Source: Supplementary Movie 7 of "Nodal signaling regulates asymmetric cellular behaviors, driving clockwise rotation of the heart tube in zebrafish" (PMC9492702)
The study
The authors film heart muscle precursor cells in living, anaesthetised zebrafish embryos while the left and right heart primordia form the heart tube. They track individual cells and test the role of Nodal signalling, which is normally restricted to the left side.

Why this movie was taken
It is the knockdown condition, to be compared with uninjected embryos. The embryo was injected at the one- to two-cell stage with a morpholino against southpaw (spaw), a zebrafish Nodal homolog. It carries Tg(myl7:EGFP-CAAX), which puts GFP on the membranes of myocardial cells only (shown in grey). Coloured dots mark individually tracked myocardial cells; the dot colours are not explained for this movie. Single panel after a title card; dorsal view, anterior to the top. Confocal stacks (2 µm steps) were volume rendered, one every 10 min, starting at 19-20 hours post-fertilization. The printed clock (h:min, upper right) ends at 12:00. No scale bar is visible in the frames supplied.

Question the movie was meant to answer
With spaw knocked down, how do the left and right heart primordia and their cells move and change shape over time, and how do the two sides compare?

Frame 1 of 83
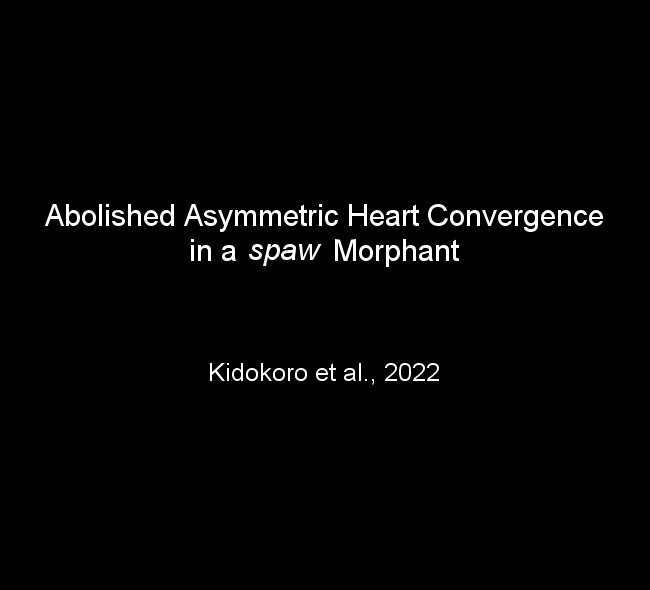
The heart begins as two sheets of myocardial precursors, left and right, derived from the anterior lateral plate mesoderm. In zebrafish generally, these epithelial sheets move toward the midline over the endoderm and start to fuse at about 18 somites; by 20 somites, roughly when filming starts here, they normally form a disc or shallow cone around the endocardial precursors (PMC8230053). The disc then remodels into a tube that extends anteriorly and jogs to the left. The tube's length probably comes largely from cells rearranging and changing shape, since few cardiomyocytes divide at this time.

Southpaw, a Nodal ligand, normally signals in the left lateral plate and switches on left-sided targets in the left heart primordium. Other work shows that left cardiac cells then migrate faster than right ones and that the cone rotates and jogs left; in spaw morphants both sides slow down, the speed difference is lost and the jog becomes random (PMC3554567). Here the morpholino should reduce Southpaw before that bias is set up, so the test is whether the left and right sheets now behave alike. The myl7-driven membrane GFP will outline only myocardial cells, leaving endocardium, endoderm and other neighbours unseen.

No tissue is visible yet: this is the title card. It announces that asymmetric convergence is abolished, which is the authors' conclusion and still has to be judged from the cells.

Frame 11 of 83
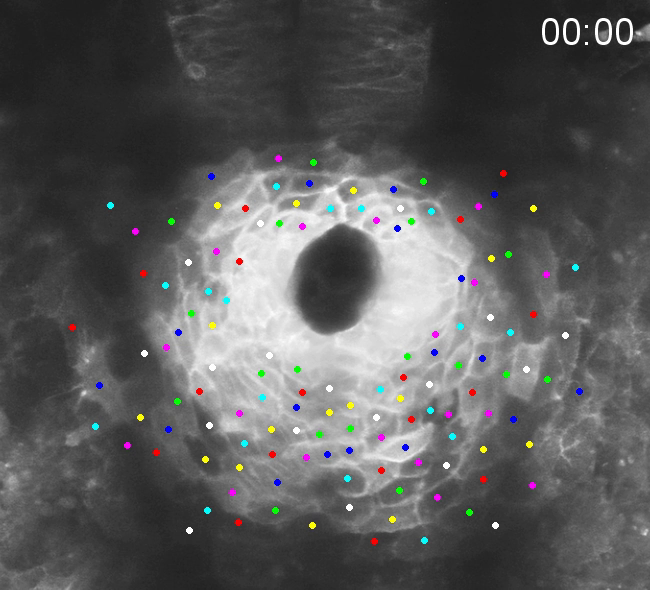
The left and right heart primordia have already met at the midline and joined into a ring of myocardium both anterior and posterior to a central opening. The unlabelled opening is the future lumen, where endocardial precursors would be expected. A bright membrane seam runs forward from its anterior tip, probably marking where the two sides fused most recently.

The myl7 reporter is strongest around the opening and fades outward. Ventricular precursors normally occupy the centre, with atrial and later-differentiating cells outside, so this probably reflects earlier differentiation, though overlapping cells in a rising cone would also add brightness. Posterior cells are packed in several rows, many stretched from side to side.

Both sides look similarly broad, but normal embryos can also be nearly symmetric this early. At clock 00:00 the tracked cells only set the baseline; their movements must show whether Southpaw loss equalises the two sides.

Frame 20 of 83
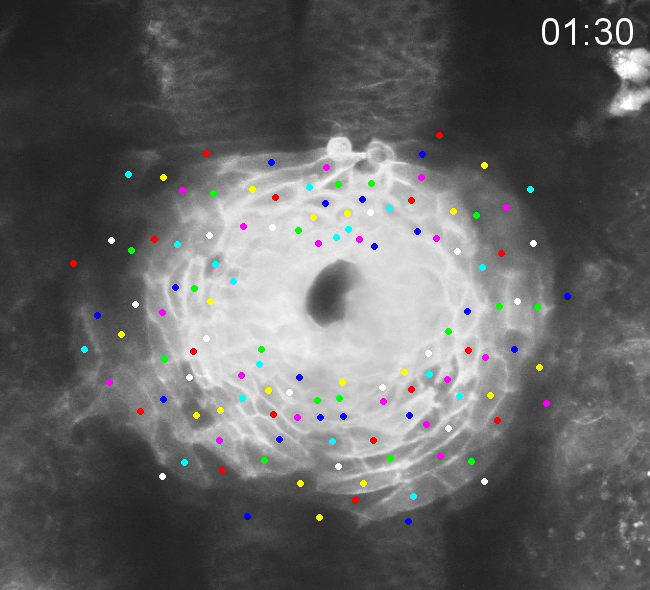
The two primordia are closing around the central opening, and the ring is contracting toward it. The lumen shrinks from the first frames, losing about a quarter of its open area in half an hour, and by 01:30 it is down to about half its original width and length. Its anterior rim moves furthest into the opening, as tracked cells flanking the seam draw close together across the midline, which supports that seam as the fusion line. Flanking cells stream anteriorly and, at the front, medially, while posterior cells advance, many stretched along the ring in concentric rows. This probably reflects crowding and tension around the rim as the disc rises into a cone; overlap of tissue at different depths could also hide part of the opening.

Left and right move in roughly mirrored paths, with no left lead: rear flank cells advance equally, while the right flank as a whole advances about 1.4 times as far as the left and shortens more along the ring. The ring does not turn. This fits loss of Southpaw bias, though it is still early. Fainter peripheral cells are now more visible, perhaps newly expressing myl7. Two rounded cells at the anterior edge may be dividing or being extruded.

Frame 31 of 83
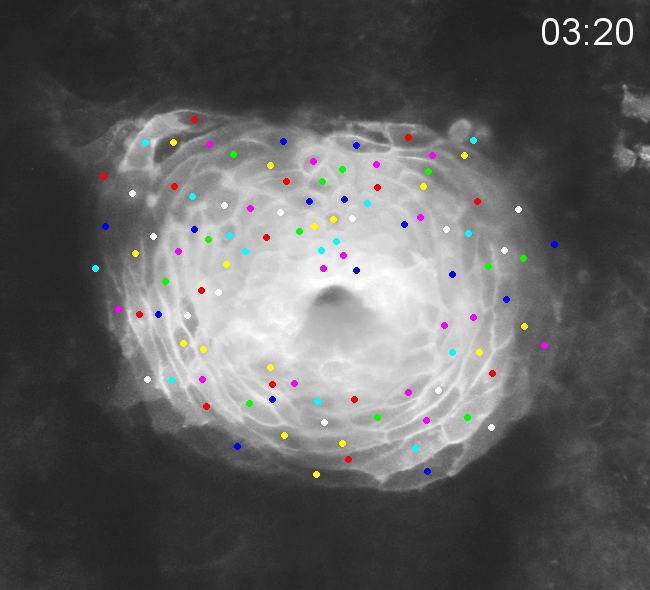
The ring is now lengthening at its front as well as closing. Tracked cells flanking the fusion line draw together across the midline by roughly a third, while those nearest the lumen move posteriorly away from the anterior edge, stretching that territory by about 40%. This looks like convergent extension, though tilting of the cone could exaggerate it. The lumen stays open until about 02:20, then its posterior part fills with dim tissue, leaving a dark crescent under a sharp anterior rim. Tilting, with the posterior wall coming into view, is likelier than full closure; many posterior inner tracks also end, perhaps as cells become hidden.

Flank cells on both sides lie in narrow rows along the ring, suggesting circumferential tension. Left flank cells now advance anteriorly farther than right ones, while right anterior cells shift more medially. The sides are therefore not perfectly mirrored, but front and rear show no coherent rotation, and drift may contribute. The two rounded anterior cells gave no clear daughters, so division remains unsupported.

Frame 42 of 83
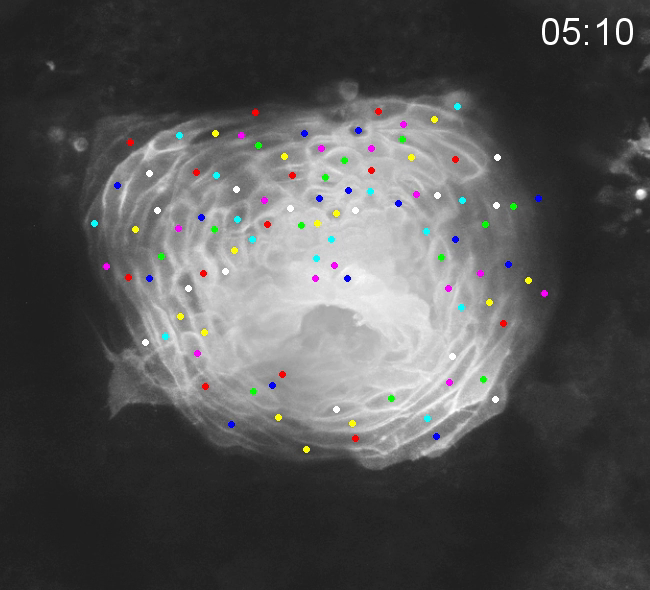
The cone is probably tilting: its outer base swings forward while the rim of the lumen is carried back. Flank cells on both sides advance anteriorly, the posterior edge follows at about two-thirds of their average pace, and the midline cells nearest the lumen move posteriorly with its sharp anterior rim. Behind that rim, the pale posterior wall comes into fuller view, which supports tilting over closure. The fusion-line territory keeps narrowing and lengthening, each by about a fifth, more modestly than before. Flank cells remain stretched along the ring, and anterior cells form transverse arcs as neighbours feed in from both sides.

Right flank cells now advance about one and a half times as far as left ones, reversing the earlier left lead, so that lead was not a stable bias. Anterior edge cells converge from both sides, the left ones farthest, while posterior cells spread slightly apart. A rotating disc would instead carry front and rear cells in opposite directions across the midline. This fits lost Southpaw bias, though an uninjected embryo is needed for comparison.

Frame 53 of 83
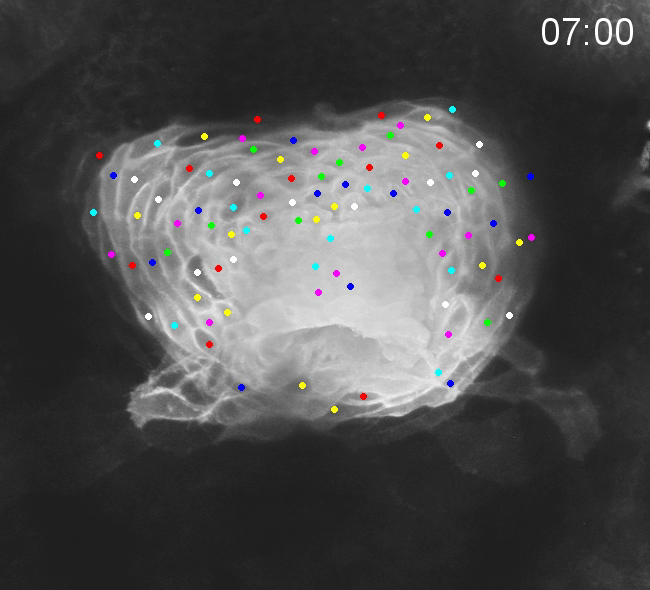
The cone keeps tilting as its posterior wall rolls forward, probably tucking beneath the rim. Posterior cells now advance about as fast as the right flank, the rim shifts posteriorly, and several tracks between them end. Midline cells nearest the lumen also move posteriorly as rows in front of them edge forward, stretching the inner sheet by about a quarter, while the anterior edge stalls.

Rotation, not evident before, now appears. Right flank cells advance nearly three times as far as left ones, anterior cells drift left, and posterior cells shift right: a counterclockwise turn of only about 4 degrees that uniform drift cannot explain. In other work, normal cones rotate clockwise in dorsal view, by 30 to 36 degrees (PMC8230053). Southpaw loss has therefore probably removed the left lead without guaranteeing perfect symmetry; this may be random or residual bias.

Behind the ring, a left posterior cluster brightens and gains cells, and several fainter flat cells appear on the right. They are probably later-differentiating cells switching on myl7 outside the disc; in other work, a sheath of such progenitors trails from the future arterial pole to both sides (PMC5962599).

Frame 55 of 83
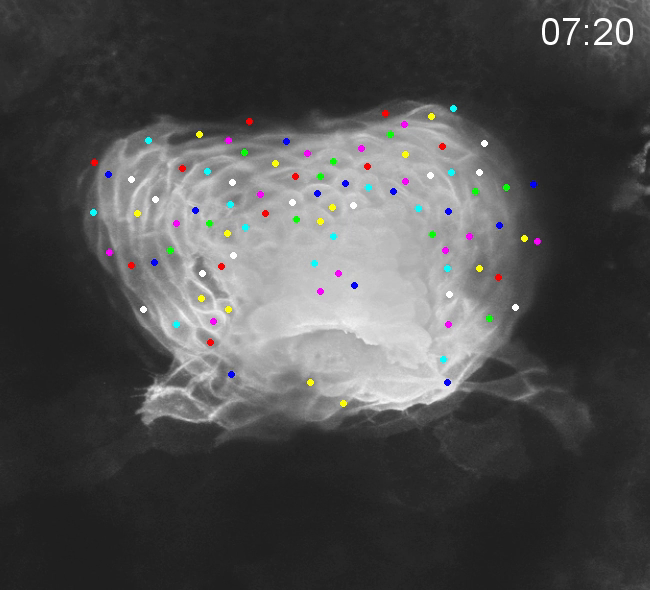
The cone's base keeps rolling forward from behind while the rim largely stalls: midline cells nearest the lumen no longer move posteriorly, yet the posterior wall continues to advance and another posterior track ends. This fits that wall tucking beneath the rim, though 20 minutes is short.

Most right inner posterior flank cells advance clearly, whereas most of their left counterparts barely move anteriorly and edge medially. The rearmost tracked cell on each side breaks this pattern: the left one moves forward and outward as far as the fastest right cells, while the right one scarcely advances. With posterior midline cells still shifting right, a weak counterclockwise turn remains possible but is slight. The front is less consistent with simple rotation: left anterior cells move left but right ones edge right, spreading the anterior edge, and cells at both anterior corners slip backward, perhaps as the sheet curves over its margin. Loss of the left lead therefore still looks firmer than any organised reversal.

Behind the ring, the left myl7-positive cluster is drawn medially while the fainter right cells barely move, suggesting unequal recruitment toward the heart, probably at its arterial end. Fine spikes on the left cluster's outer edge are probably retraction fibres, although filopodia are possible.

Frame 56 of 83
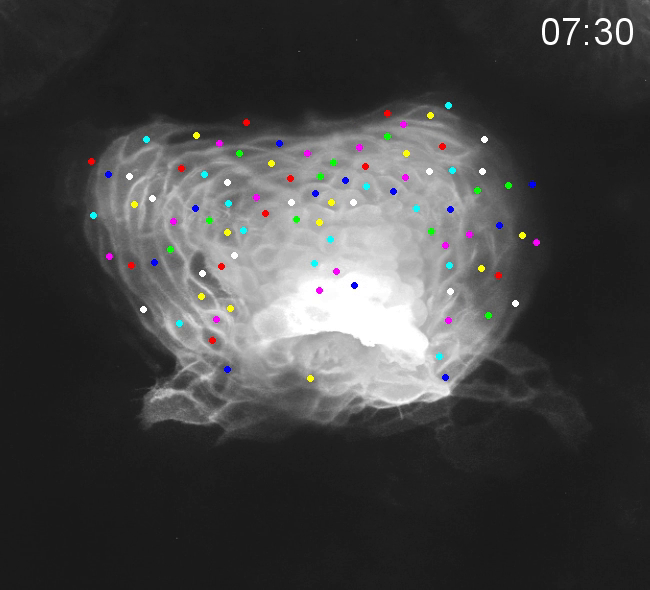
The inner myocardium around the lumen has not suddenly switched on more myl7. Its glare appears within ten minutes while the outer tissue and background dim, which points to a change in acquisition or display scaling. The new contrast does reveal rounded, closely packed cell outlines in the inner sheet, probably ventricular precursors, unlike the long, ring-aligned flank cells. The glare near the rim probably combines strong reporter with overlapping folded tissue. Brightness cannot be compared across this step, although the posterior clusters had already brightened before it, when the background was steady.

The tracked cells continue their slow movement. The right inner posterior flank advances a little farther than the left, whose cells edge mainly medially, while the rim and nearby midline cells barely move. The posterior midline edges forward and another track there ends, consistent with further tucking. Left anterior cells drift outward, but right ones move inconsistently, so the sides remain unequal without clear whole-disc rotation.

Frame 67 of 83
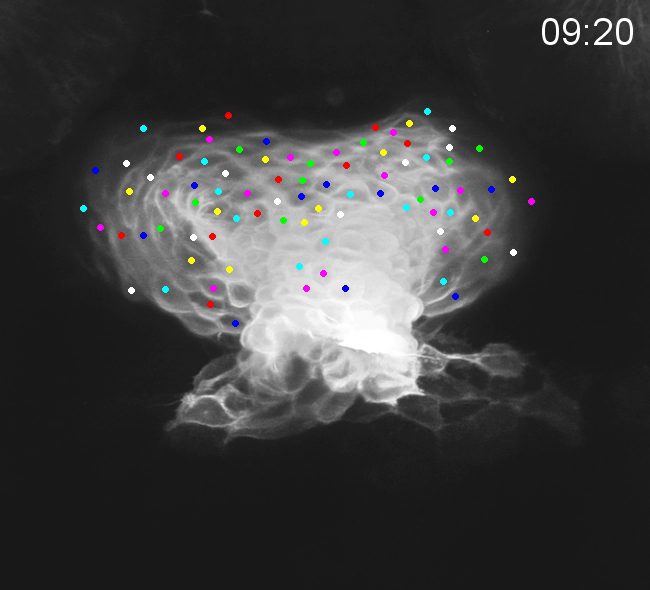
The cone is opening into a short tube. Both flanks of the broad base, probably atrial, sweep forward and pull clear of the tissue behind, exposing a narrow column of rounded, probably ventricular cells. The base stays almost as wide and tracked inner midline rows do not lengthen, so the visible column grows mainly by tilting and unwrapping of the flanks rather than local stretching. The last posterior midline track ends, consistent with tucking underneath.

Right flank cells advance about twice as far as left ones near the back. Anterior cells shift left while the rearmost ones shift right, adding about another 3 degrees of counterclockwise turn, which uniform drift cannot explain. Loss of the left lead holds, but the sides are not equal; one embryo cannot show whether this reversal is random.

The posterior myl7-positive strands now visibly run into the rim at the ventricular end, as expected of cells joining the arterial pole. The glare near that rim fades, returns with another step in the background and then shrinks again, so it does not report a change in myl7.

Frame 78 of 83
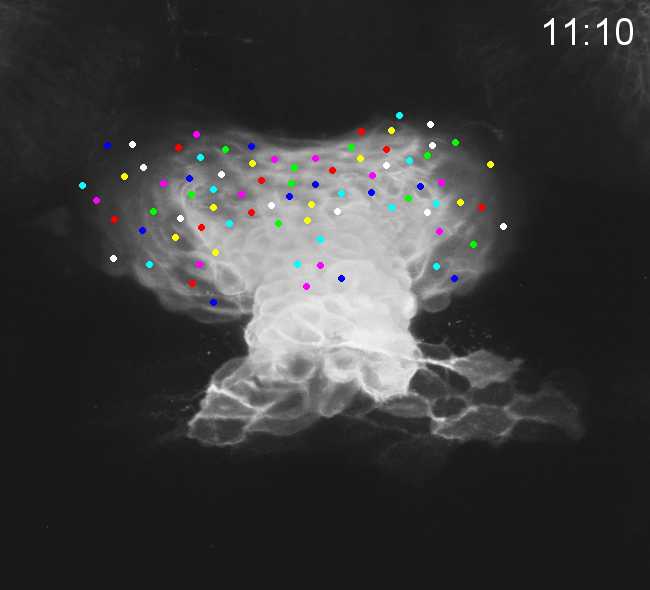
The cone is becoming a tube as its broad, probably atrial base rolls up from both sides. Rear flank cells on both sides move forward, exposing more of the narrow column, while tracks end along the anterior and lateral edge, probably as cells curve out of view. Tracked cells in the column move far less, so its visible lengthening still comes mainly from unwrapping.

Left flank cells now advance slightly farther than right ones, and the disc shows no net turn, so the right side is not ahead in this interval. Until about 10:00 the rear flanks part in mirror image, left cells moving left and right cells moving right. After that, rear cells on both sides and the front and right of the base shift left while the column near the rim moves only about a third as far; simple drift cannot explain this, but slight leftward tilt or early jogging could.

Behind the column, the left myl7-positive cluster draws medially, whereas right-hand cells remain spread as a network of flat, polygonal cells, still connected to the probable arterial pole.

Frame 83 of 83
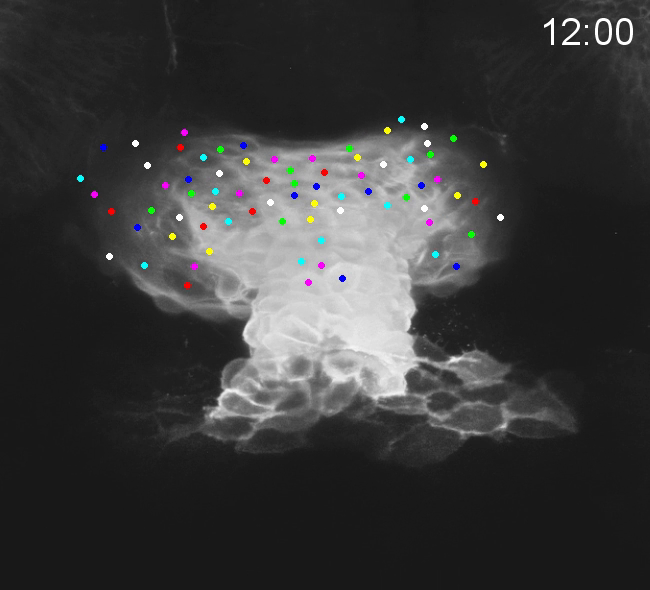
The tube has almost stopped lengthening, while its probably atrial base keeps remodelling unevenly. Right rear flank cells still advance, but left rear cells slide outward with almost no advance, and only the outermost left cells move clearly forward. The right side is therefore ahead again, so which side leads changes from one interval to the next. Many anterior and right-hand base cells also shift left while the column cells stay nearly still, so leftward tilt or a weak counterclockwise turn remains possible. Neither yet amounts to a clear jog, and the heart ends close to the midline with a broad base.

Behind the column, the left myl7-positive cluster draws in markedly, leaving fine, probably retraction fibres outside it, while the right network stays spread. Its cells are probably joining the arterial end, though that fate is not shown.

Overall, early convergence was roughly mirrored with no stable left lead, consistent with lost Southpaw bias. Later inequalities show that this loss does not enforce perfect symmetry; judging them needs uninjected controls and more embryos.

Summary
The heart forms as left and right myocardial sheets fuse around a lumen, rise into a cone and tilt into a tube. At 00:00 the sheets have already joined as a ring, and by 01:30 its opening is about half its original width and length. By 03:20 midline cells near the front are converging across the fusion line while their rows lengthen, and flank cells lie stretched along the ring. From about 03:20 to 07:00 the outer, probably atrial base moves forward, the rim moves back and posterior tracks end, probably as that wall tucks underneath. By 09:20 both flanks have unwrapped from a column of rounded, probably ventricular cells. At 12:00 the tube is short and near the midline, with a broad base and no clear jog.

The lead changes sides: right flank to 01:30, left to 03:20, then mostly right. By 07:00 rear flank cells on both sides have advanced equally; from 03:20 to 12:00 as a whole, right flank cells advance about 1.3 times as far as left ones, and about 1.6 times at the rear.

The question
This movie answers it largely for movement. Both sides converge and roll forward, and the left never gains a stable lead. By 05:10 the left and right peripheral territories have each shortened to about 0.7 of their length along the ring. In the study's uninjected embryo (Movie 1) the disc turns clockwise by about 44 degrees in 8 h 50 min, its left flank outruns the right, and its left periphery shortens to about 0.57 while widening. Here the disc turns about 11 degrees the other way in 12 h and the left periphery does not widen. That fits loss of Southpaw's left bias.

The sides are not strictly equal. Right flank cells advance farther in several intervals (ending at frames 20, 42, 53, 67 and 83), left ones in others (frames 31 and 78). "Abolished asymmetry" therefore means loss of the normal left lead rather than strict symmetry. Flank cells are elongated on both sides, but individual cell shapes were not measured. One morphant and one uninjected embryo, without evidence of knockdown efficiency, cannot settle it.

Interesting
1. The base makes a weak counterclockwise turn, opposite to normal hearts, mostly between 05:10 and 09:20. Other work finds that spaw morphants jog at random, which depends on residual Bmp signals (PMC3554567), so the direction may be chance. The motion is moderately certain, though tilt could mimic part of it; the cause is unknown. Tracking many spaw mutants in 3D, with and without bmp4, would show whether direction is consistent.

2. Tracked midline rows lengthen until about 07:00, then stop or shorten slightly, while the exposed column keeps growing. Early rearrangement may give way to folding and unwrapping. I am fairly confident, though tilt distorts projected lengths. Measuring along the curved sheet in 3D, and blocking myosin at each stage, would test this.

3. Behind the arterial end, left myl7-positive cells form a compact cluster that draws inward, while right ones stay spread as a flat network. A similar difference appears in the uninjected embryo, so it probably does not come from Southpaw loss. They may be late-added arterial-pole cells, from the progenitor sheath described there (PMC5962599), recruited unequally; their fate is unknown. Photoconverting each group and following it, with second heart field markers, would test this.

